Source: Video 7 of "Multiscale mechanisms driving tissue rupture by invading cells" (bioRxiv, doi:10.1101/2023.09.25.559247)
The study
The authors place spheroids of human ovarian adenocarcinoma cells (OVCA433) on a confluent monolayer of human mesothelial cells (ZT, from a benign pleural effusion) and use live imaging and modelling to study how the two tissues interact mechanically.

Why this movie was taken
It follows the movement of individual cells in a spheroid; no knockdown or drug is stated. Left panel: fluorescence labelled as the basal mesothelium, with E-cadherin-tdTomato (red, mesothelial cells' adhesion protein) and H2B-mNeon (green, spheroid cell nuclei). Inset: transmitted-light view, probably of the same spheroid. Right: velocity maps of tracked spheroid nuclei, with arrows for motion over dt = 3 min; top, XZ side view; bottom, RZ view (radial projection about the spheroid's central vertical axis). The mesothelium is towards negative Z; axis units are not printed. Spinning-disk confocal, one frame every 3 min; the printed clock runs from 0 to 891 min. Spheroids are about 50 µm across; scale bar lengths are not stated for the movie.

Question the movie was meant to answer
How do spheroid cells move over time, do they have a preferred direction, and what happens in the mesothelial layer meanwhile?

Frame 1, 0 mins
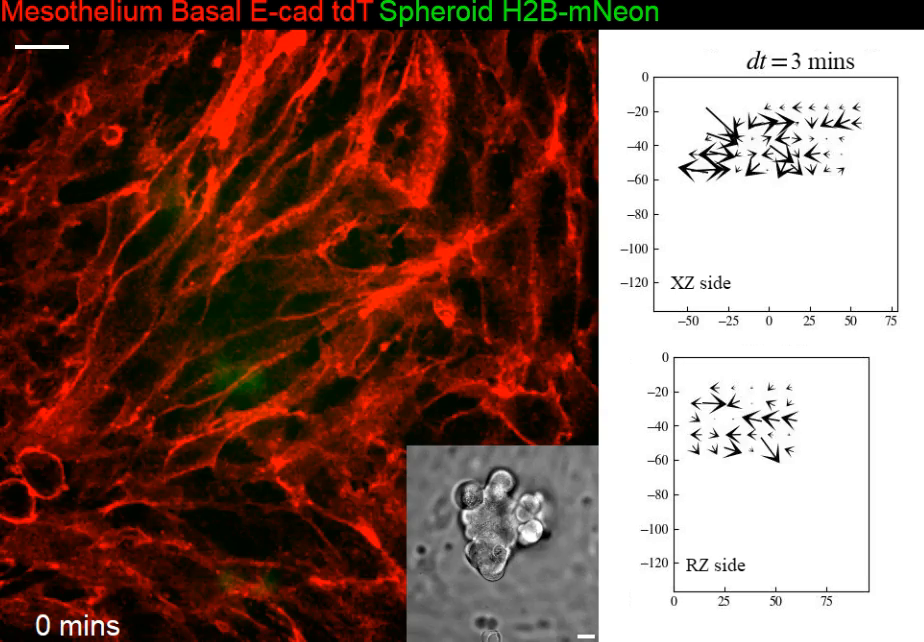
This is a model of the start of peritoneal metastasis, with a floating cluster of ovarian cancer cells meeting the mesothelium, the cell sheet that lines the abdominal cavity. Mesothelial cells normally form a thin, continuous barrier, held together by cell-cell adhesions and anchored to matrix beneath. In other work, ovarian cancer spheroids attach through integrins and use actomyosin pulling to push mesothelial cells aside; cells can also insert between them. By tracking the spheroid nuclei while imaging the base of the sheet, the experiment asks whether cancer cells move with a preferred direction and whether the sheet yields.

At the start the mesothelium appears largely intact. Its cells are elongated and overlapping, with E-cadherin-tdTomato along long borders and processes and more weakly across cell bodies. The dark ovals are probably nuclei or thin, poorly labelled cell areas, though small gaps cannot be excluded. The H2B-mNeon signal is only faint, blurred patches, so the cancer nuclei probably lie above this basal plane. The tracked nuclei agree, all sitting in the upper part of the Z range, and their arrows point in mixed directions, with no shared downward flow yet. The spheroid is lobed, with rounded cells bulging from its edge, and has not visibly spread.

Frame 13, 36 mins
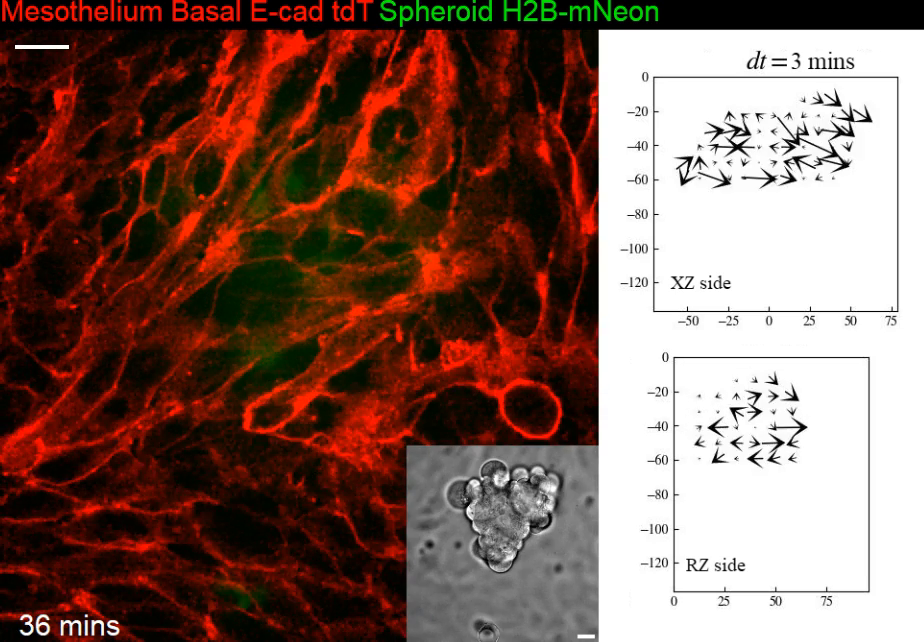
The mesothelial sheet is remodelling but has not opened beneath the spheroid. Over 36 minutes its cells slide and change shape: a long E-cadherin-rich band near the spheroid shortens into a compact, star-shaped focus with processes radiating from it, while another cell just outside the spheroid becomes sharply outlined with a blunt end. Actomyosin contraction probably gathers membrane and junctions here, but this could be ordinary mesothelial motility, since borders also shift away from the spheroid. Some change may come from cells moving through the focal plane.

The spheroid rearranges mostly in the first few minutes, becoming a broader, knobbly triangle, which suggests rolling or settling rather than spreading. Around 12–18 minutes many nuclei share a sideways drift, but by 36 minutes their directions are mixed again. The radial map shows no sustained inward, outward or downward flow, and the tracked nuclei remain above about −60. H2B-mNeon stays diffuse at the base, so the cancer cells have probably not yet intercalated.

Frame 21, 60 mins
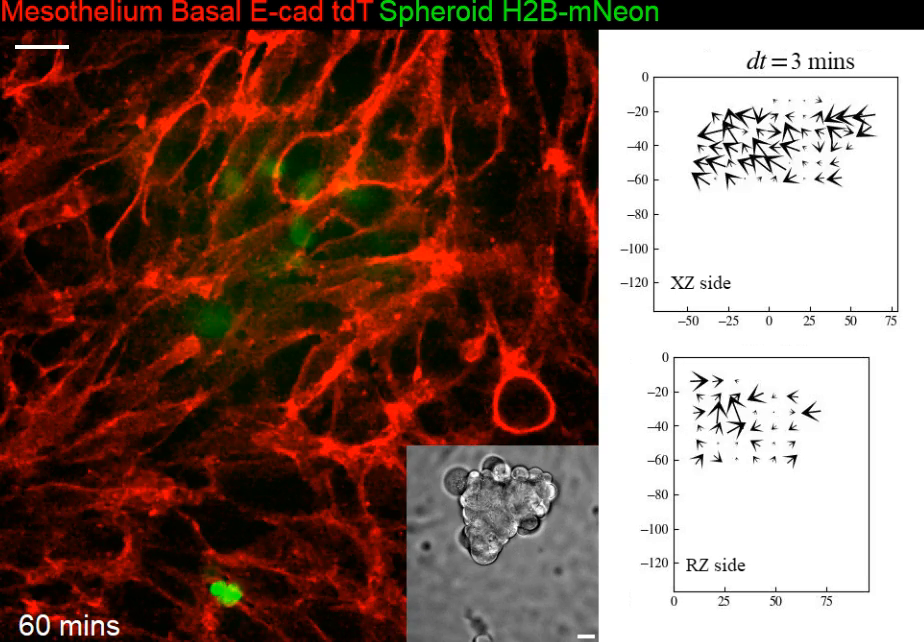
The cancer cells may be making closer contact with the mesothelium, but they have not clearly entered it. H2B-mNeon beneath the spheroid resolves from a diffuse haze into several nucleus-sized patches, most sharply between 57 and 60 minutes. The mesothelial outlines change abruptly in the same step, including loss of the blunt-ended cell's sharp outline, so a focal shift probably contributes. Tracked nuclei still lie above about −60, which argues against bulk descent.

Spheroid nuclei first drift together sideways, then mostly reverse by 57–60 minutes, with some upward motion; the uppermost outer nuclei also move inward. With its outline becoming shorter and more compact, the spheroid is probably rocking or rounding up on a still-weak attachment rather than spreading.

The mesothelium continues remodelling without an obvious clearing, and its star-shaped E-cadherin focus persists. A detached, lobed H2B-mNeon nucleus brightens steadily well away from the spheroid; it is probably a lone cancer cell settling, though chromatin condensation could also brighten it.

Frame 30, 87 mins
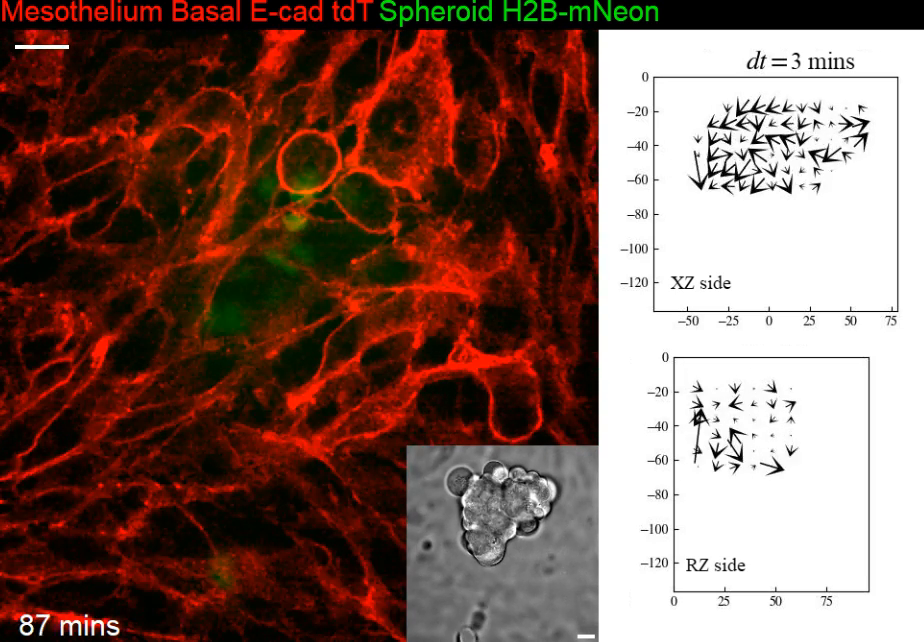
Mesothelial cells beneath the spheroid are rounding locally, while the cancer cells remain mostly above them. Two adjoining E-cadherin-lined profiles become nearly circular by 66 minutes; at 87 the larger is still round and the smaller is being drawn out. They may be mesothelial cells rounding for mitosis, cells losing spread contact with the base, or membrane cupped around cancer cells pressing down; the weak, blurred H2B-mNeon inside cannot decide. Contact with the spheroid may not be needed, since a rounded cell well outside it opens into an elongated U over the same period.

Beneath the spheroid, E-cadherin thins at 72–78 minutes, partly recovers at 84 and thins again at 87, so focus could explain the apparent clearing. Spheroid nuclei share a sideways drift for much of the interval, with brief downward motion around 84 minutes, but reach only about −65. That fits shifting on a weak attachment better than invasion.

The lone cancer nucleus dims abruptly at 72 minutes and is almost at background by 87, even though the other nuclei sharpen, so it probably did not settle stably, as I suggested earlier.

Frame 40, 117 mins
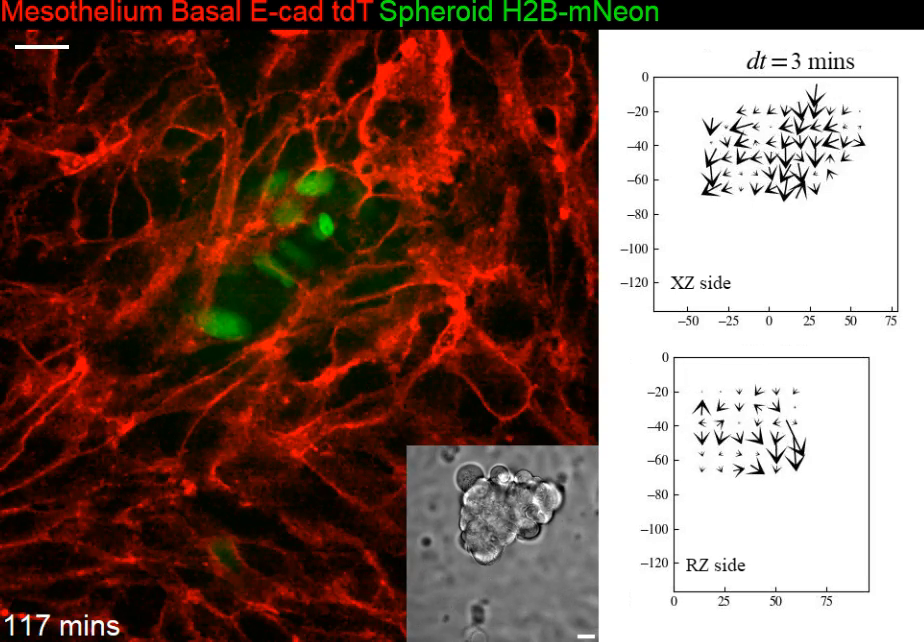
Two mesothelial cells divide beside the spheroid while cancer nuclei begin to reach the basal plane. The smaller round E-cadherin-lined profile is cleaved first, into two unequal outlines at 90 minutes; its larger neighbour pinches at 93, forms two adjoining circles by 96 and spreads into tapered outlines by 102. This sequence fits cytokinesis, so the earlier rounding was probably mitotic rather than lost spreading or membrane cupping. Mesothelial chromatin is unlabelled, so this rests on shape.

From 96 minutes the H2B-mNeon nuclei right next to the new daughters brighten and sharpen steadily, some compact, others elongated, within an E-cadherin-poor region. This progressive gain is harder to blame on focal flicker and suggests the first cancer cells are pushing between mesothelial cells, perhaps exploiting weakly labelled gaps or places that mitotic rounding has loosened. Tracked nuclei increasingly move downward, with the outer, lower ones also moving outward by 117, though they reach only about −70. The spheroid's outline barely changes, consistent with firmer anchorage before spreading.

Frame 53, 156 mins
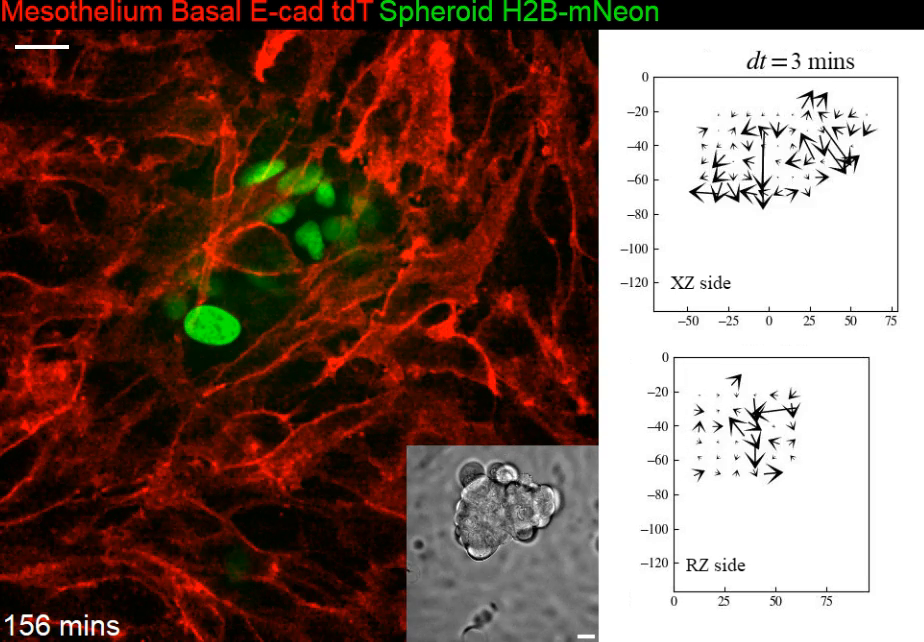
Cancer cells are now establishing themselves in the basal plane at two sites. At one edge, a nucleus that was blurred at 117 minutes sharpens from 129 and becomes a broad oval with visible chromatin texture by 156. It is much larger than its compact neighbours, so this cell has probably gained adhesion and spread, flattening its nucleus. On the other side, several small nuclei come into focus together within an E-cadherin-poor pocket, probably still crowded or less spread. E-cadherin-lined mesothelial processes persist between the sites, so cancer cells are inserting locally rather than clearing one hole.

Beside them, the star-shaped E-cadherin focus disperses from about 129 minutes as a broad, tapered mesothelial cell body appears, showing continued sheet remodelling, though not necessarily pushing by the cancer cells.

Upper nuclei move in mixed directions, but some of the lowest move outward at 156. They still reach only about −70 to −75, so the basal plane probably lies near there and my earlier depth argument against entry was weak. The spheroid's bulk has hardly spread.

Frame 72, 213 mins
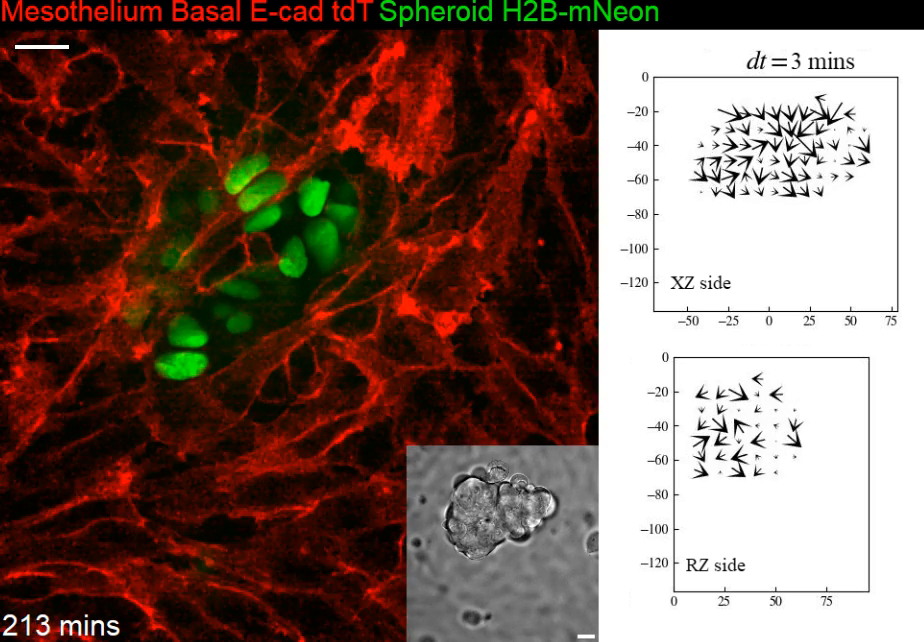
The cancer cells' separate entry sites are merging into one elongated, E-cadherin-poor opening. More H2B-mNeon nuclei sharpen between the two sites from about 186 minutes, so local insertion now looks like the start of a shared clearing, although mesothelial strands still cross it. The large edge nucleus moves outward and is joined by a neighbour that brightens gradually. No condensed or splitting chromatin appears, so this cell was probably recruited from above rather than born by division.

Within the opening, a mesothelial cell apparently divides: its tapered profile is circular by 174 minutes, stays round until about 195, flattens at 201 and is cleaved by 204–207 into two unequal outlines that share a wall by 213. The crossing strands there are therefore partly newborn daughters, not just remnants. Another round profile just outside the rim gains inner partitions by 213 and may also be dividing. Beside the opening, a broad mesothelial cell's edge frays and pulls back slightly, consistent with retraction.

Many tracked nuclei move sideways and downward by 213 minutes, but the radial flow is mixed. The spheroid's bulk remains compact, so entry precedes overall spreading.

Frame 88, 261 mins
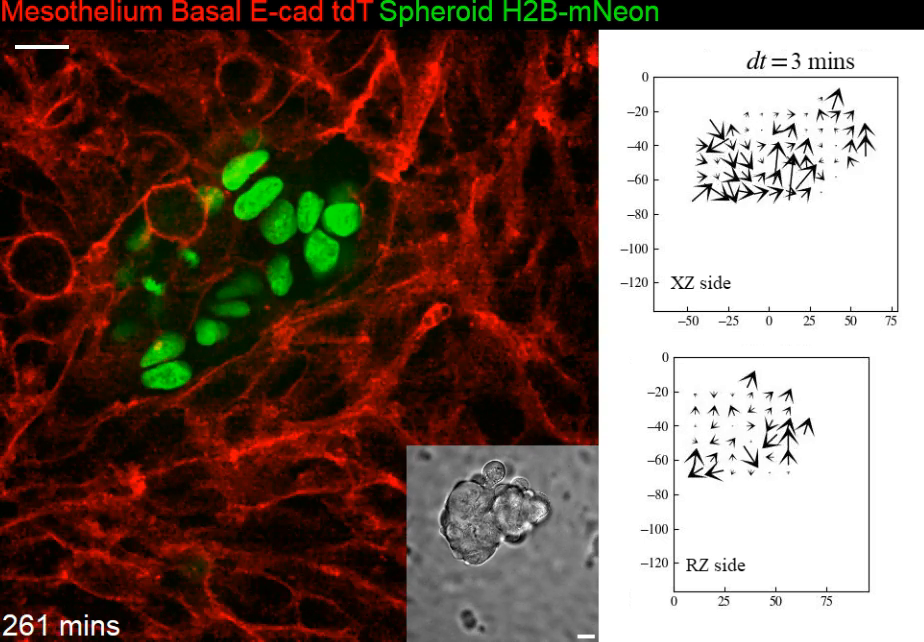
A cancer cell divides within the invaded region while the mesothelial strands crossing it are lost. At the opening's edge, H2B-mNeon condenses into separate chromosome-like strands by 231 minutes, gathers into an irregular compact mass at 246–252, and lies in two small, separate bodies by 258–261. This fits prophase or prometaphase through anaphase better than apoptotic fragmentation, so invading cells can still proliferate, although one division adds little to an opening populated mainly by recruitment.

The outlines of the two recent mesothelial daughters thin into fine processes and are mostly gone by 261, so these newborn cells may have failed to re-establish spread contact, or been displaced. On the far side, the E-cadherin-poor area extends beyond the nearest cancer nuclei, perhaps because their unlabelled protrusions lead the nuclei. A round E-cadherin profile without H2B-mNeon appears beside the opening by 258; that mesothelial cell may be entering mitosis or detaching.

Spheroid nuclei drift downward and sideways at 222–228 minutes, then many move upward at 237–252. Basal nuclei sharpen at that reversal, so refocusing may contribute; the spheroid's bulk remains compact.

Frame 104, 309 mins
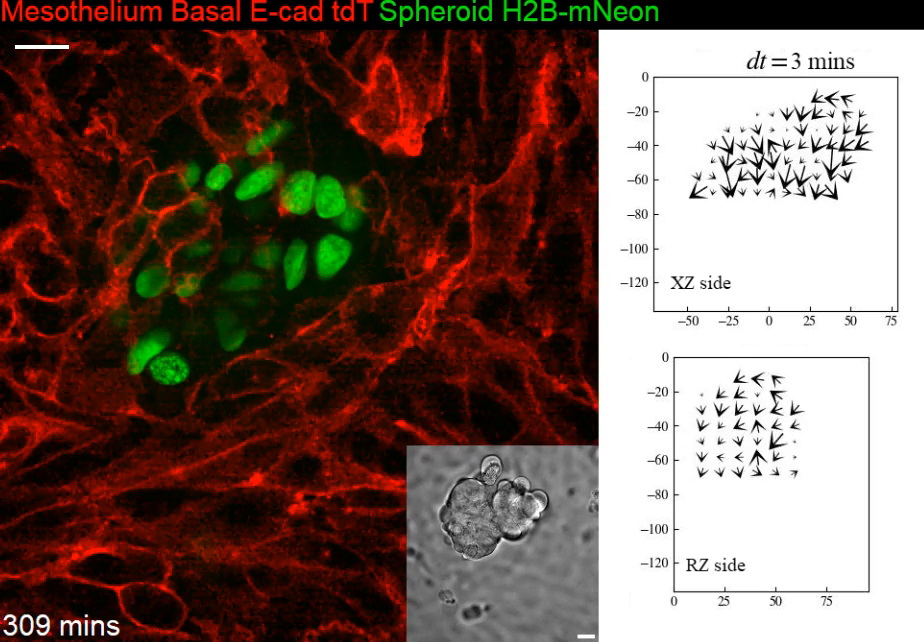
The mesothelium and the invading cancer cells are both still proliferating while the opening's rim retracts. The round E-cadherin profile beside the opening holds its shape through 294 minutes, furrows at 297 and becomes two adjoining outlines by 300 that persist at 309. That is cytokinesis by shape, not detachment. The two condensed H2B-mNeon bodies give way to larger, rounded nuclei over 282–294 minutes, consistent with daughters decondensing. At the outer edge, another cancer nucleus becomes coarsely speckled by 303–309, probably in prophase.

On the far side, the frayed mesothelial edge becomes a blunt, E-cadherin-rich front and withdraws slightly, probably by actomyosin contraction after losing adhesion. Central cancer nuclei dim while several rim nuclei stay sharp, suggesting that spreading is strongest at the rim, although tilt could contribute.

Spheroid motion changes from mixed to largely downward and sideways by 300–309, with many nuclei also moving inward. This could feed cells toward the opening, but the lower limit stays near −70 and the bulk remains compact.

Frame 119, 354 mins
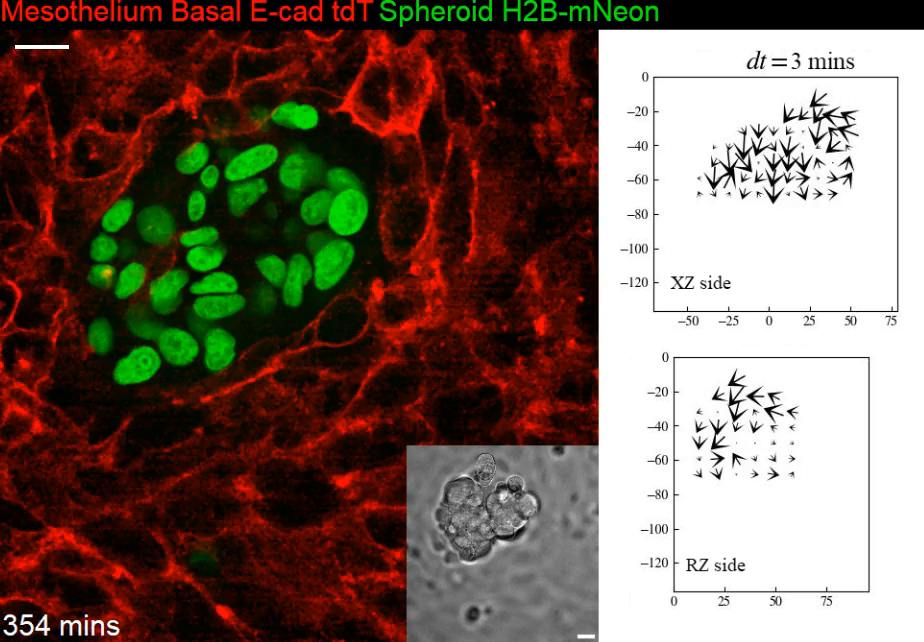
The cancer cells now feed into the opening as a more coherent stream. From 339 minutes, upper nuclei move inward and down, nuclei nearer the axis descend, and the lowest move mainly outward. This would carry cells through the spheroid's core and spread them at its base, though rolling could contribute because upper and basal nuclei also drift in opposite sideways directions.

Below, H2B-mNeon nuclei come into view in the dim centre in one step at 330 minutes and stay; the step itself is probably focal, but it shows that the earlier dimming did not mark lasting exclusion. On the less open side, E-cadherin strands still overlap the cancer nuclei through 351 minutes. Their apparent disappearance at 354 coincides with all nuclei sharpening within 3 minutes and with changes in distant mesothelium, so it is better read as a focal jump than as loss of the sheet. Elsewhere an E-cadherin-poor margin persists beyond the nuclei.

The speckled edge nucleus condenses into mitotic chromosomes by 318 and compacts by 324–330, confirming mitotic entry; it is gone by 339 without a resolved anaphase. The spheroid's bulk remains compact.

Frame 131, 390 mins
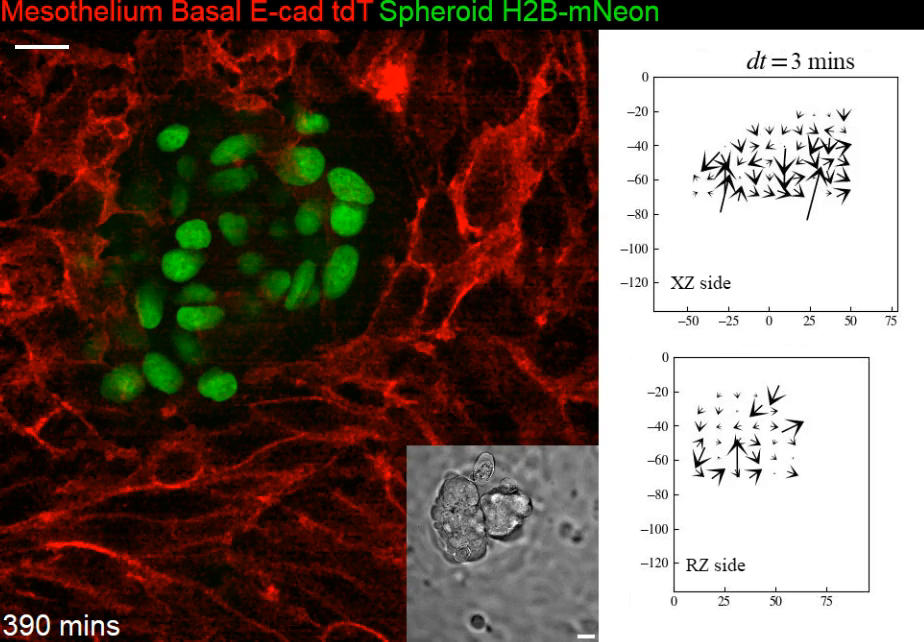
The cancer cells hold the opening while its two sides behave differently. On the more open side, their nuclei stay sharp, and the mesothelial borders beyond them are remodelled into taut-looking strands across a wider E-cadherin-poor margin. The star-shaped mesothelial cell at the rim fills in and shrinks to an intense compact focus by 390 minutes, probably contracting as its adhesions fail, although pre-mitotic rounding is possible. On the opposite side, E-cadherin strands are again in view from 357, and several cancer nuclei among them blur and are mostly gone by 390. Part of this is tilt or focus, though these cells may have lifted out of the basal plane or mesothelial cells may be re-covering the area; the sheet has not been cleared there.

The inward-and-down stream persists until about 366–372 minutes, then breaks up into mixed motion. It therefore looks pulsed rather than steady; the isolated long upward arrows may be tracking errors. The spheroid's lobes become smoother with a clearer cleft, suggesting compaction within each lobe rather than bulk spreading.

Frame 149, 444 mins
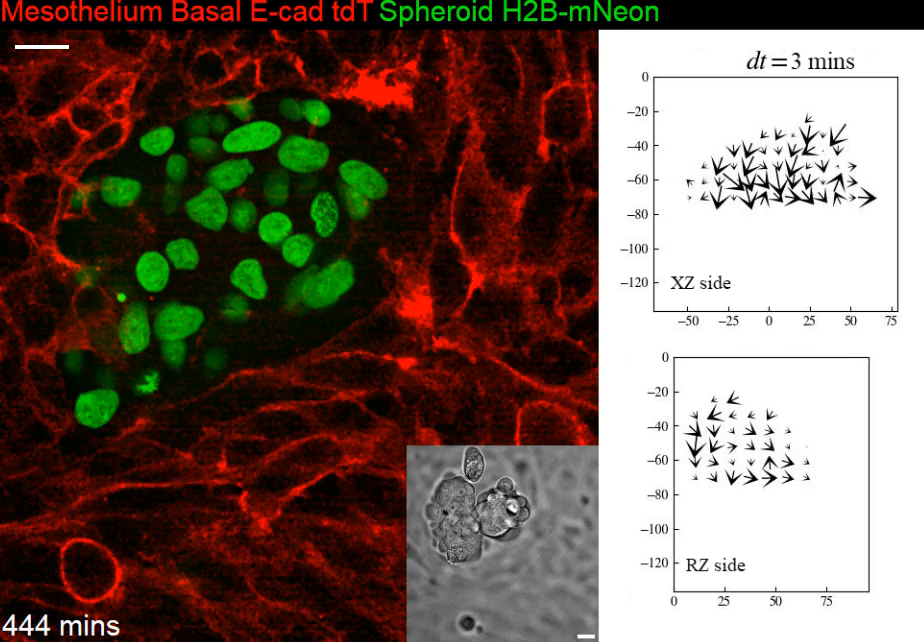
The cancer cells resume a coherent descent and widen their foothold. From about 417 minutes, upper nuclei move inward and down, and by 444 nuclei near the axis descend while many of the lowest move outward. This renewed stream supports a pulsed supply of cells through the core, spreading at the base. More nuclei lie in the basal plane, several broad with clear chromatin texture, including on the side where nuclei had faded, so mesothelial re-covering there was not lasting. A brief dimming at 426 minutes is probably focal.

At the more open rim, taut mesothelial strands thin and disappear, and by 426–444 an E-cadherin-rich focus forms beside the opening, probably as a detached edge recoils and contracts. The earlier focus flattens along the rim without rounding, weakening the pre-mitotic explanation.

Cancer cells keep proliferating: one edge nucleus turns speckled at 417 and forms condensed, irregular chromosomes by 444, when another looks prophase-like. Far from the spheroid, a mesothelial cell rounds from 417, perhaps for mitosis.

